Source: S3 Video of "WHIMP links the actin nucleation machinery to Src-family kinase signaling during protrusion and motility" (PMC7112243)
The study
The authors characterise a mouse WASP-family protein, WHIMP, and use siRNA knockdown in cultured mouse cells to compare it with other actin nucleation factors (the WAVE proteins, N-WASP, JMY) in membrane protrusion and cell migration.

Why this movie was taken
It is one of a set of competition-type wound assays, in which control and knockdown cells face each other across the same gap. The cells are B16-F1 mouse melanoma cells. Those at the top received a control siRNA; those at the bottom received an siRNA against Brk1, an essential component of the WAVE regulatory complex, used to deplete WAVE proteins indirectly. The two groups were grown in chambers separated by a 0.5 mm silicone barrier, which was removed to leave a cell-free area. Phase contrast, 10x objective, single field, no fluorescent marker; one image every 5 min for 12 h at 37°C. No clock or scale bar is printed.

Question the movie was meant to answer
How do control and Brk1-siRNA cells compare in moving into the shared cell-free area over 12 h?

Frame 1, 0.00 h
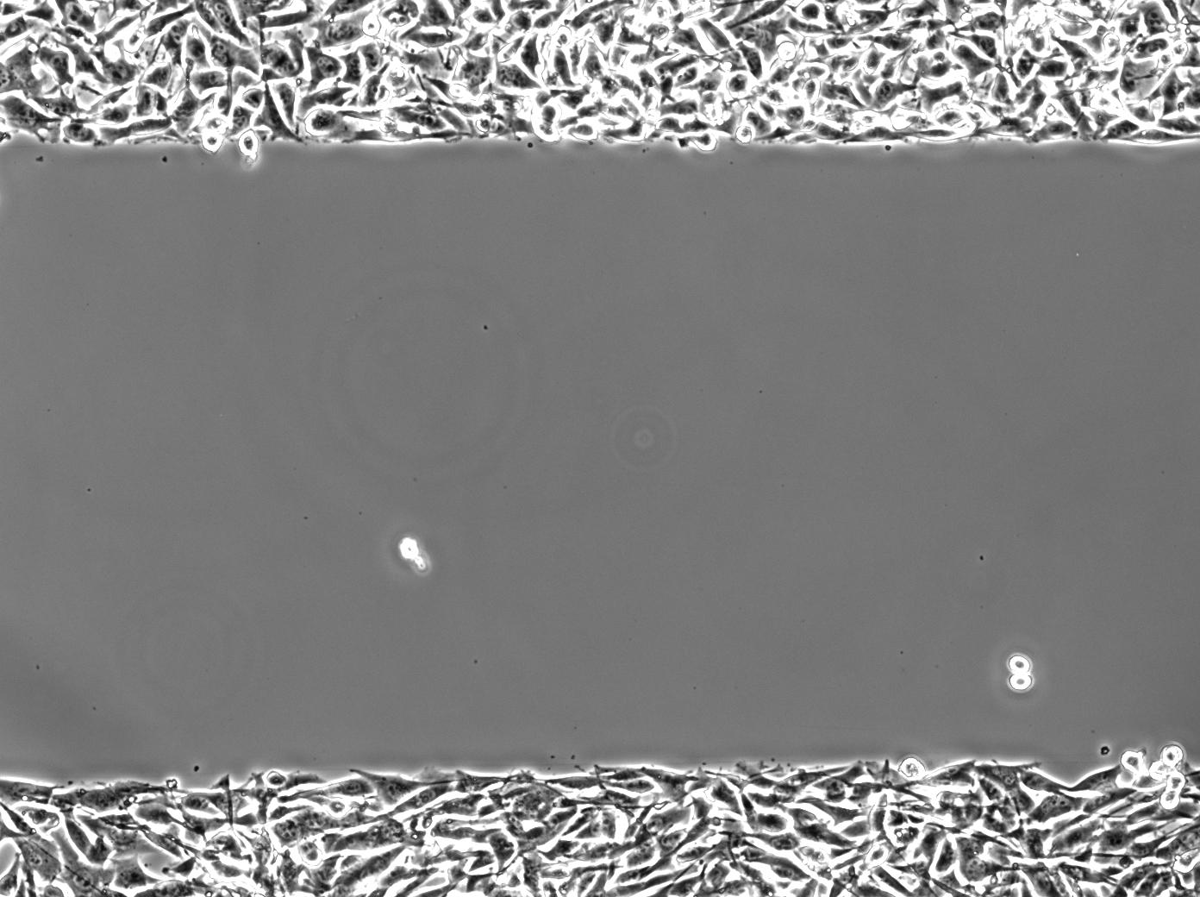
Two sheets of B16-F1 melanoma cells face each other across bare substrate, and each is about to migrate into it using its own actin machinery. In these cells, Rac normally activates the WAVE complex at the leading membrane, WAVE switches on Arp2/3, and branched actin pushes out a broad lamellipodium. Adhesions and myosin contraction then bring the cell body forward. Brk1 is a small subunit that stabilises the WAVE complex, so its loss should deplete WAVE proteins and test how far cells can travel with little WAVE-driven protrusion. Both groups share medium and gap, so the difference should lie mainly in the knockdown, provided density and proliferation match.

At present neither sheet has invaded. Both margins still keep the straight line of the removed barrier, with edge cells lying along it and no fan-shaped lamellipodia reaching out. Both populations are crowded, and the control cells look more compact and polygonal, whereas many Brk1-siRNA cells are slender and spindle-shaped. That fits poor lamellipodial spreading, but packing or alignment could also produce it, and one frame cannot show depletion. The few rounded, phase-bright cells in the gap are probably loosely attached strays, not migrants.

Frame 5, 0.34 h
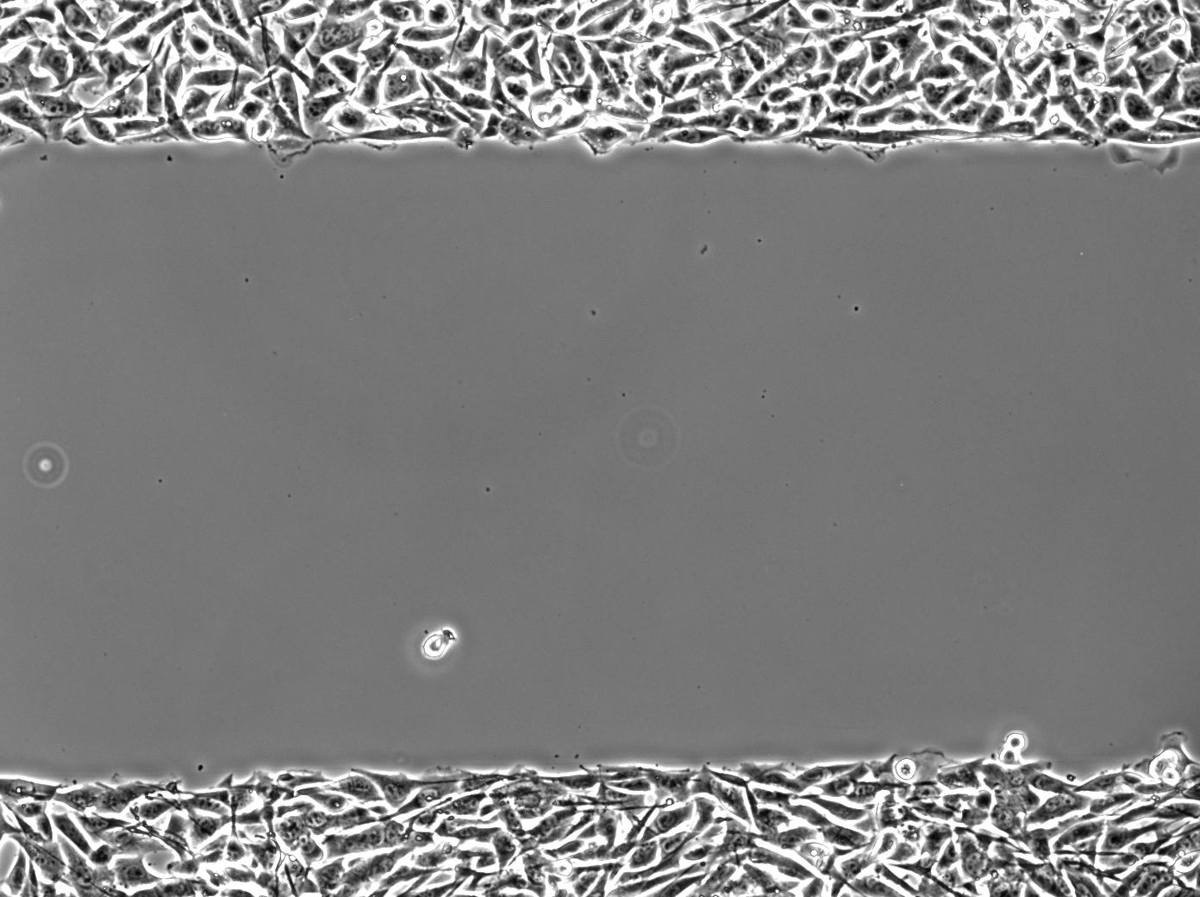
The control edge cells are starting to polarise toward the free space. Within about 10 to 20 minutes, a few have pushed thin, phase-dark sheets past the barrier line, and the one near the far right of their margin widens into a fan. Sheets this flat, growing over minutes, are most likely lamellipodia built by Rac, WAVE and Arp2/3 once neighbours no longer block that side, although phase contrast cannot identify the nucleator. Cell bodies have not followed, so this is protrusion rather than migration.

Most of the Brk1-siRNA front remains smooth, with edge cells lying along it, but small thin extensions appear near its right end, so protrusion is not abolished there. Residual WAVE, untransfected cells or other nucleators could explain them, and it is too early to rank the two sides.

Control cells also look less phase-bright, probably re-flattening after handling, though focus may contribute. The rounded strays shifted abruptly, one pair reaching the Brk1-siRNA margin, which supports loose attachment.

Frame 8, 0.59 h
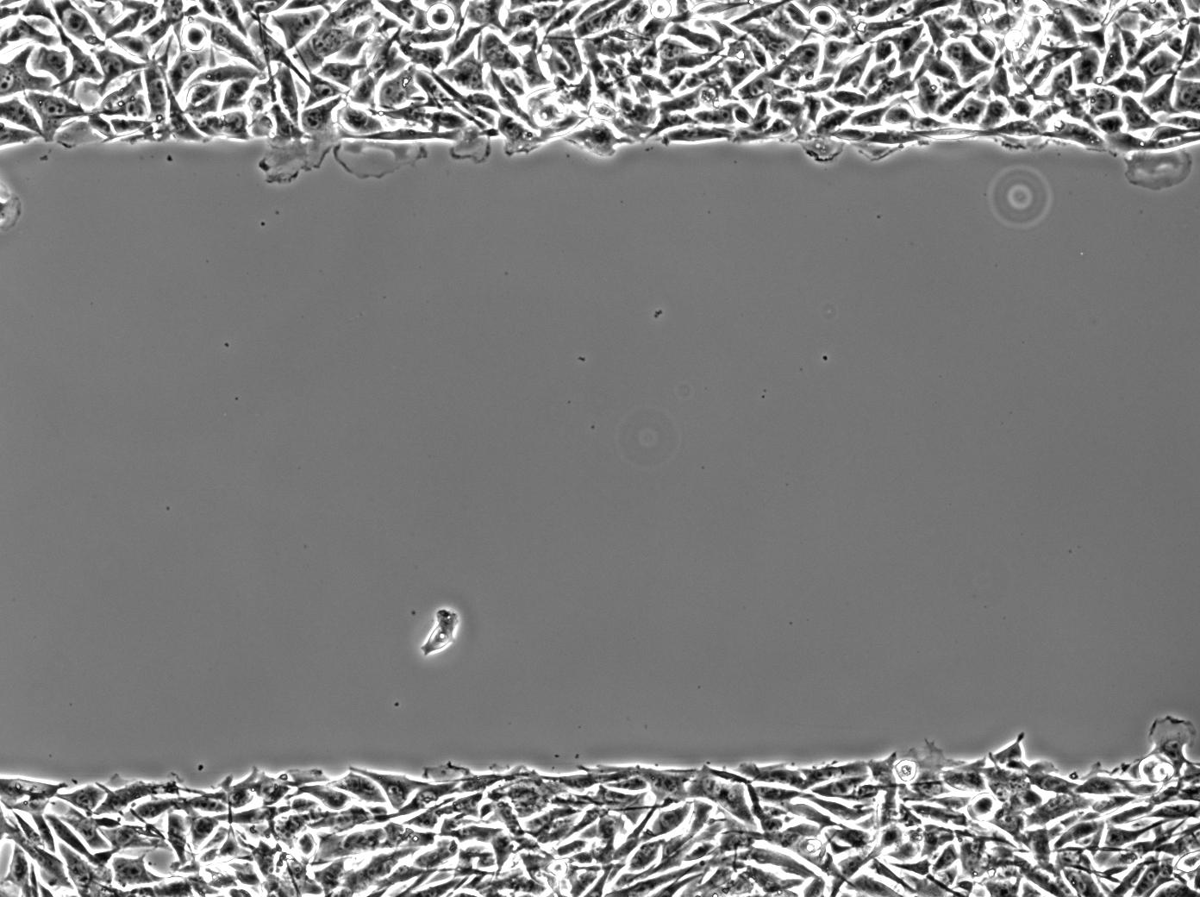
Control edge cells are being recruited into protrusion at more sites. Broad, thin fans now stand out at several points along their margin, and one left of its middle appeared within about 10 minutes. The far-right fan persists and has gained roughly 15-20 µm, judged against the 0.5 mm gap. Sustained spreading with dark, probably ruffled rims fits branched-actin lamellipodia stabilised by new adhesions, but most cell bodies still sit at the barrier line.

The Brk1-siRNA front stays mostly smooth, yet at its far right a ragged, fan-shaped sheet extends almost as fast. It emerges from the clump of rounded cells that has lain on the margin there since the start, so it could belong to a settling stray of either group rather than to an established edge cell. If it is a Brk1-siRNA cell, it may retain WAVE or use another nucleator; phase contrast cannot tell. So the difference so far lies in how many cells protrude, not in complete loss.

The strays were not just passive: the one in the gap has elongated and lost its rounded, bright form, and one at the Brk1-siRNA margin has flattened into a pointed cell. Both are probably attaching and spreading.

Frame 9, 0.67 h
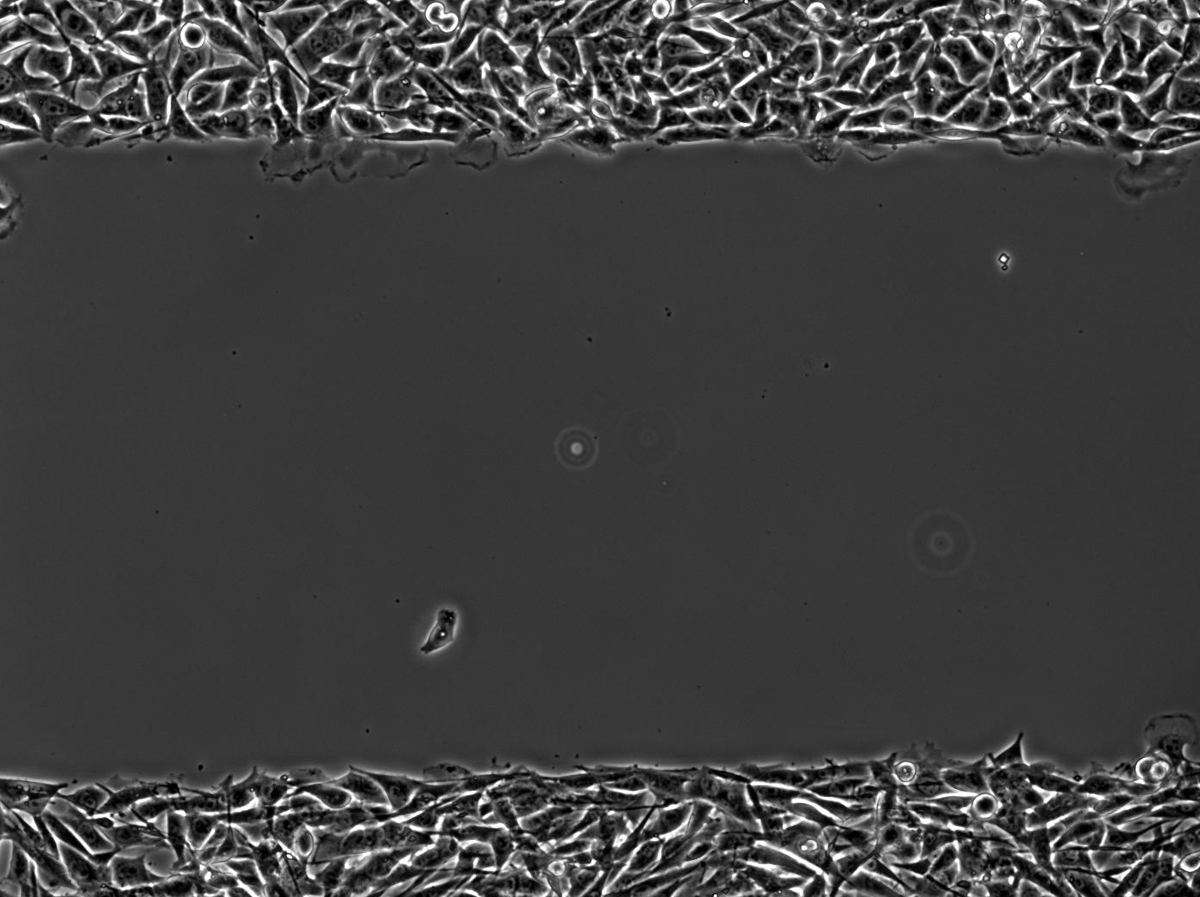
Control edge cells are now remodelling and widening their lamellipodia rather than advancing their bodies. In five minutes, the smaller fan left of the middle gained roughly 5-7 µm, while the two larger fans beside it barely moved: one rim stayed put, and the other pushed out a lobe at one side. Such uneven behaviour fits local competition between actin assembly and retrograde flow, with dark rims probably marking ruffles where membrane lifts because adhesion is weak. The far-right fan also edges forward and becomes more irregular.

The Brk1-siRNA front changes little. The fan at its far right keeps its place, its ragged rim now a smoother arc with almost no forward gain, but the nucleus already lies in the fan's base, ahead of the margin. There the body is following its protrusion while control bodies still sit at the line, so organised protrusion and early traction are both possible at this site, whichever group the cell came from.

Deep in the control sheet, one rounded cell now looks like a joined pair, probably cytokinesis, so division may contribute to later advance. The sudden darkening is equal over bare substrate and so says nothing about the cells.

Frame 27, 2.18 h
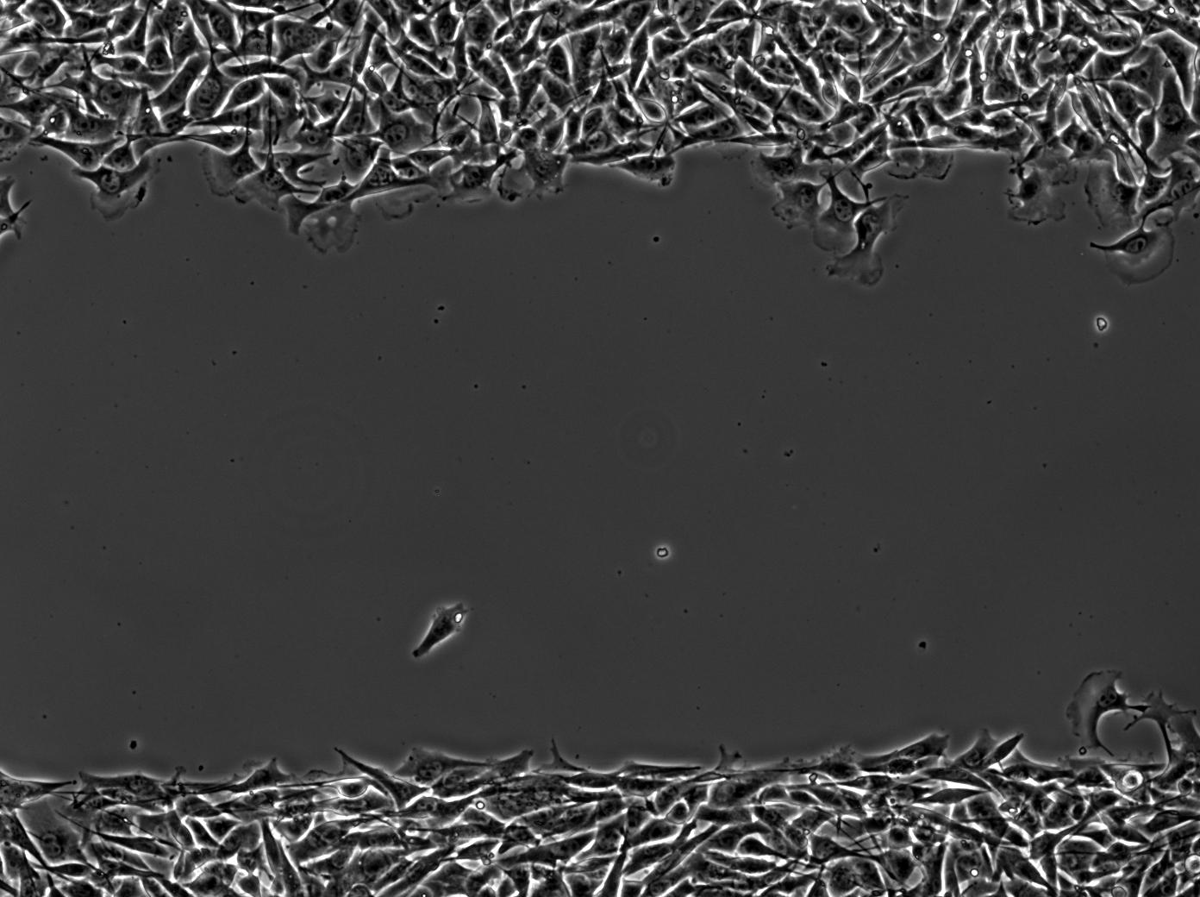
The control cells have moved from protrusion to migration: cell bodies now follow the lamellipodia. By about 1.0 h, the first nuclei have moved past the barrier line into the earlier fans, and small groups then stream out at separate points. The farthest leading rims now lie roughly 100-110 µm beyond the barrier line, about 1 µm/min if the gap is 0.5 mm. Leaders carry broad fans in front and narrow tails behind, the shape expected when branched actin pushes, new adhesions hold and myosin pulls up the rear. Stretches between groups have hardly advanced, and spaces open behind leaders, so these cells probably move as loosely attached individuals rather than a cohesive sheet.

Most of the Brk1-siRNA front has gained only some 5 µm on average, up to 10-20 µm in places, mainly through tapered, spindle-like cells with little sheet. That fits poor WAVE-driven spreading. A rounded cell inside this sheet split into two by about 0.84 h, so these cells still divide. The exception to the slow front is again at its right end, where the fan-bearing cell from the rounded clump has pulled away, trailing a tail; incomplete depletion, or a control origin, could explain it.

The elongated stray stays attached but barely moves, so attachment alone does not produce migration.

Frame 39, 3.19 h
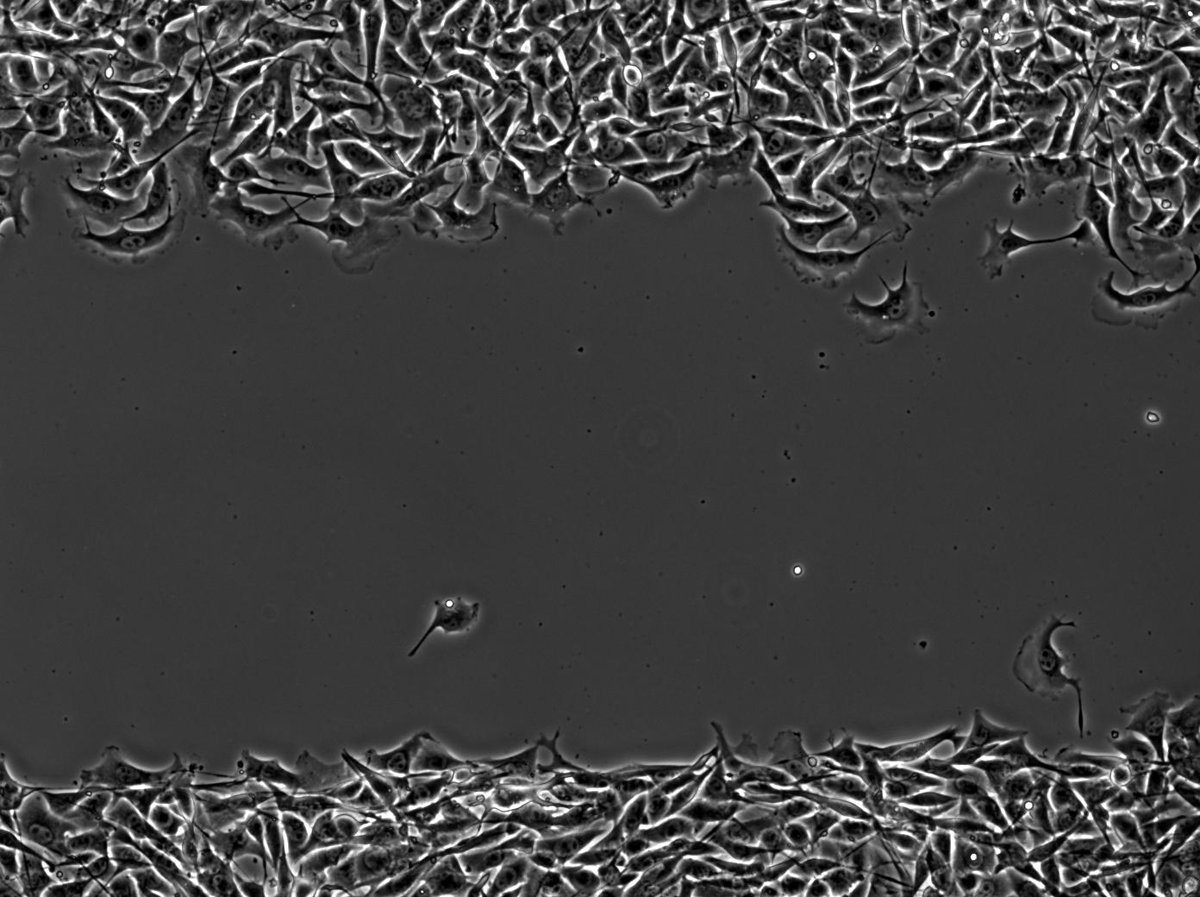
The control front is still advancing as more cells behind the leaders become motile. Stretches that lagged earlier have moved forward some 20-40 µm, so the margin is catching up with its outgrowths. The foremost cell gained about 50 µm, then its long tail snapped back to short prongs as it broke free of its neighbours. That is probably myosin contraction overcoming rear adhesions, and it supports loose, individual migration. Nearby, another control cell left the margin, spread sheets at opposite ends, then kept one as its front while the other side thinned into a long process. Competing Rac-driven fronts resolving into one would explain this.

Most of the Brk1-siRNA front has gained only about 10-20 µm, though small, thin sheets now appear at several more sites, so protrusion is weak or delayed, not absent. Its escaped crescent-shaped cell travels about as fast as control leaders, consistent with incomplete depletion. The stray, of unknown origin, has now broadened one end over a thin tail: it is polarising but hardly moving.

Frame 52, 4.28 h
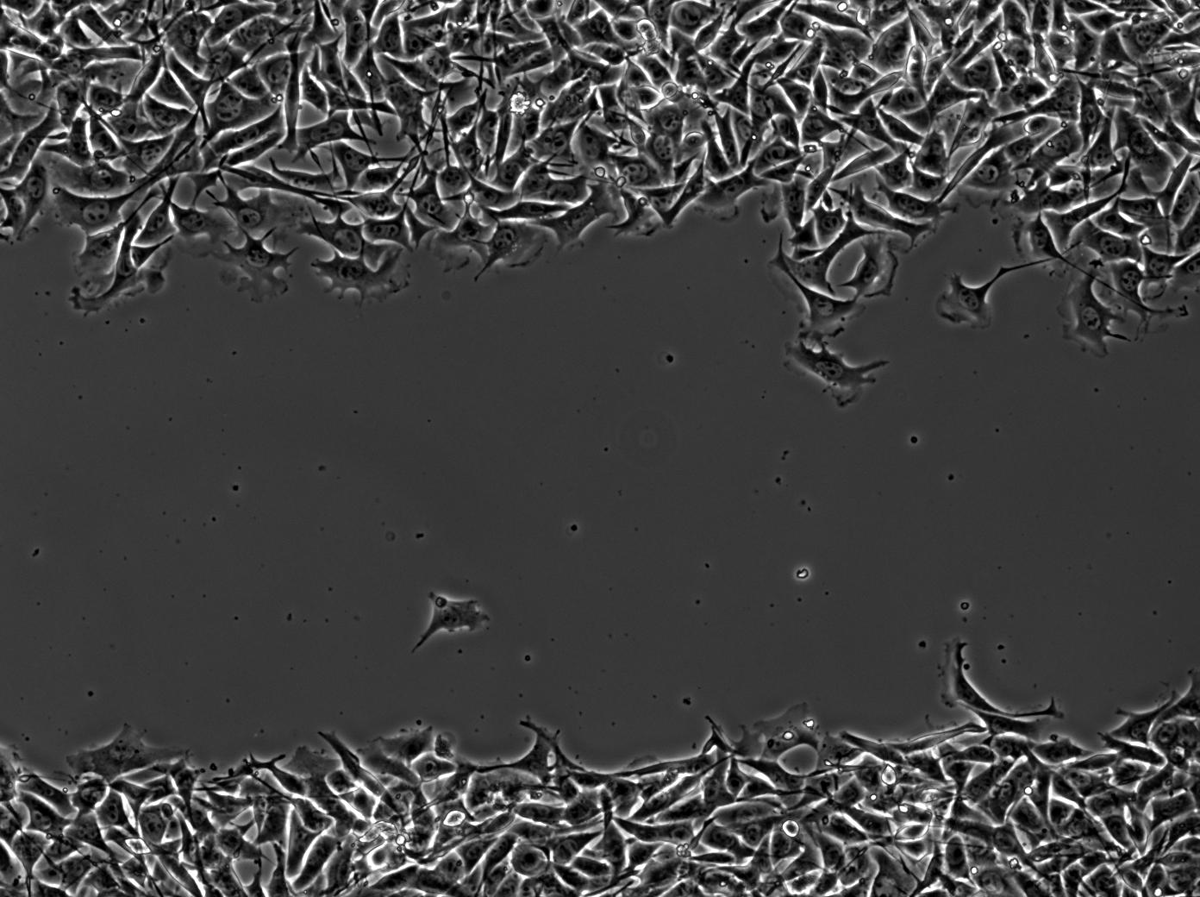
The control sheet keeps migrating, but its leaders change front rather than run straight. The foremost cell gained roughly 50 µm and moved about as far sideways: its fan turned, advance paused from about 3.5 to 3.9 h, then a new lobe appeared. Repeated shifts in where Rac-driven actin assembly dominates would explain this. The cell on the long process also pulls its body forward some 50 µm while its rear stays tethered, so protrusion there is outpacing rear release. Elsewhere, much of the control margin has gained 20-40 µm.

The Brk1-siRNA front has hardly moved overall, although a few edge cells have widened thin sheets. Spreading therefore occurs without being converted into sustained advance. The escaped cell lost its fan by about 3.7 h, narrowed to a slender crescent, and drifted sideways and back to touch its own margin. Its earlier speed did not last, perhaps because residual WAVE supports protrusion only intermittently, though control fans also collapse and re-form. The stray spreads more angularly but still barely moves.

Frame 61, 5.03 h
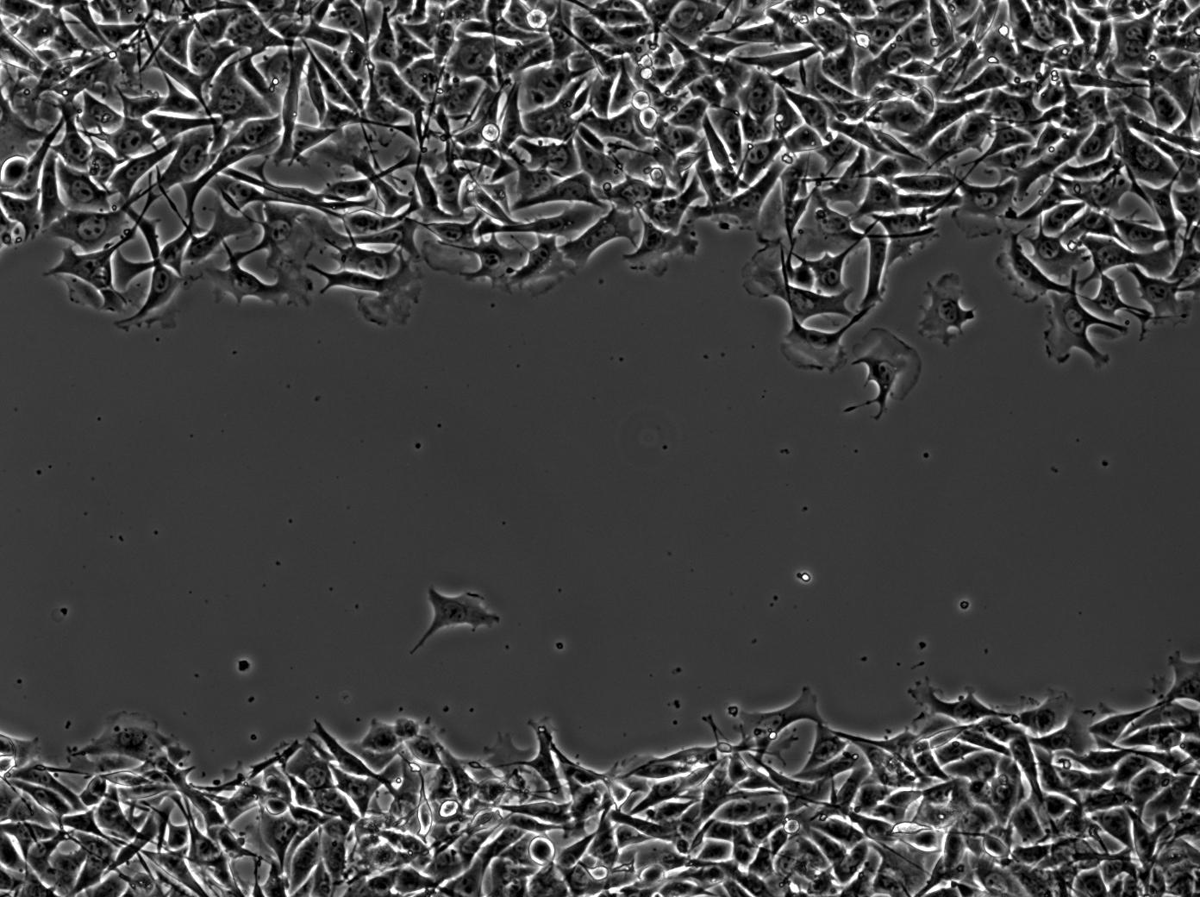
Control cells keep advancing as a loose front, but the foremost cell shows that strong protrusion does not guarantee progress across the gap. It first pushed a lobe away from its sheet and pulled free of the cell behind by about 4.7 h. A broad fan then swung sideways and partly back toward its own side, so the cell travelled some 40 µm laterally with almost no net advance. Shifting Rac-driven actin assembly, with too few neighbours to bias its direction, would explain this. The tethered control cell lost its long process after about 4.8 h and became compact without leaping forward, so releasing its rear did not by itself produce travel. Behind them, followers spread new fans, and parts of the margin gained roughly 20 µm.

The Brk1-siRNA front creeps rather than stops: it gains some 5-10 µm on average at left, middle and right alike, about half the control's average. Much of this comes from small steps at scattered edge cells, so weak protrusion is producing a little advance. Its former escapee withdrew its outward arm by about 4.7 h and now lies along the margin, so that excursion produced no lasting advance. The stray still holds its place.

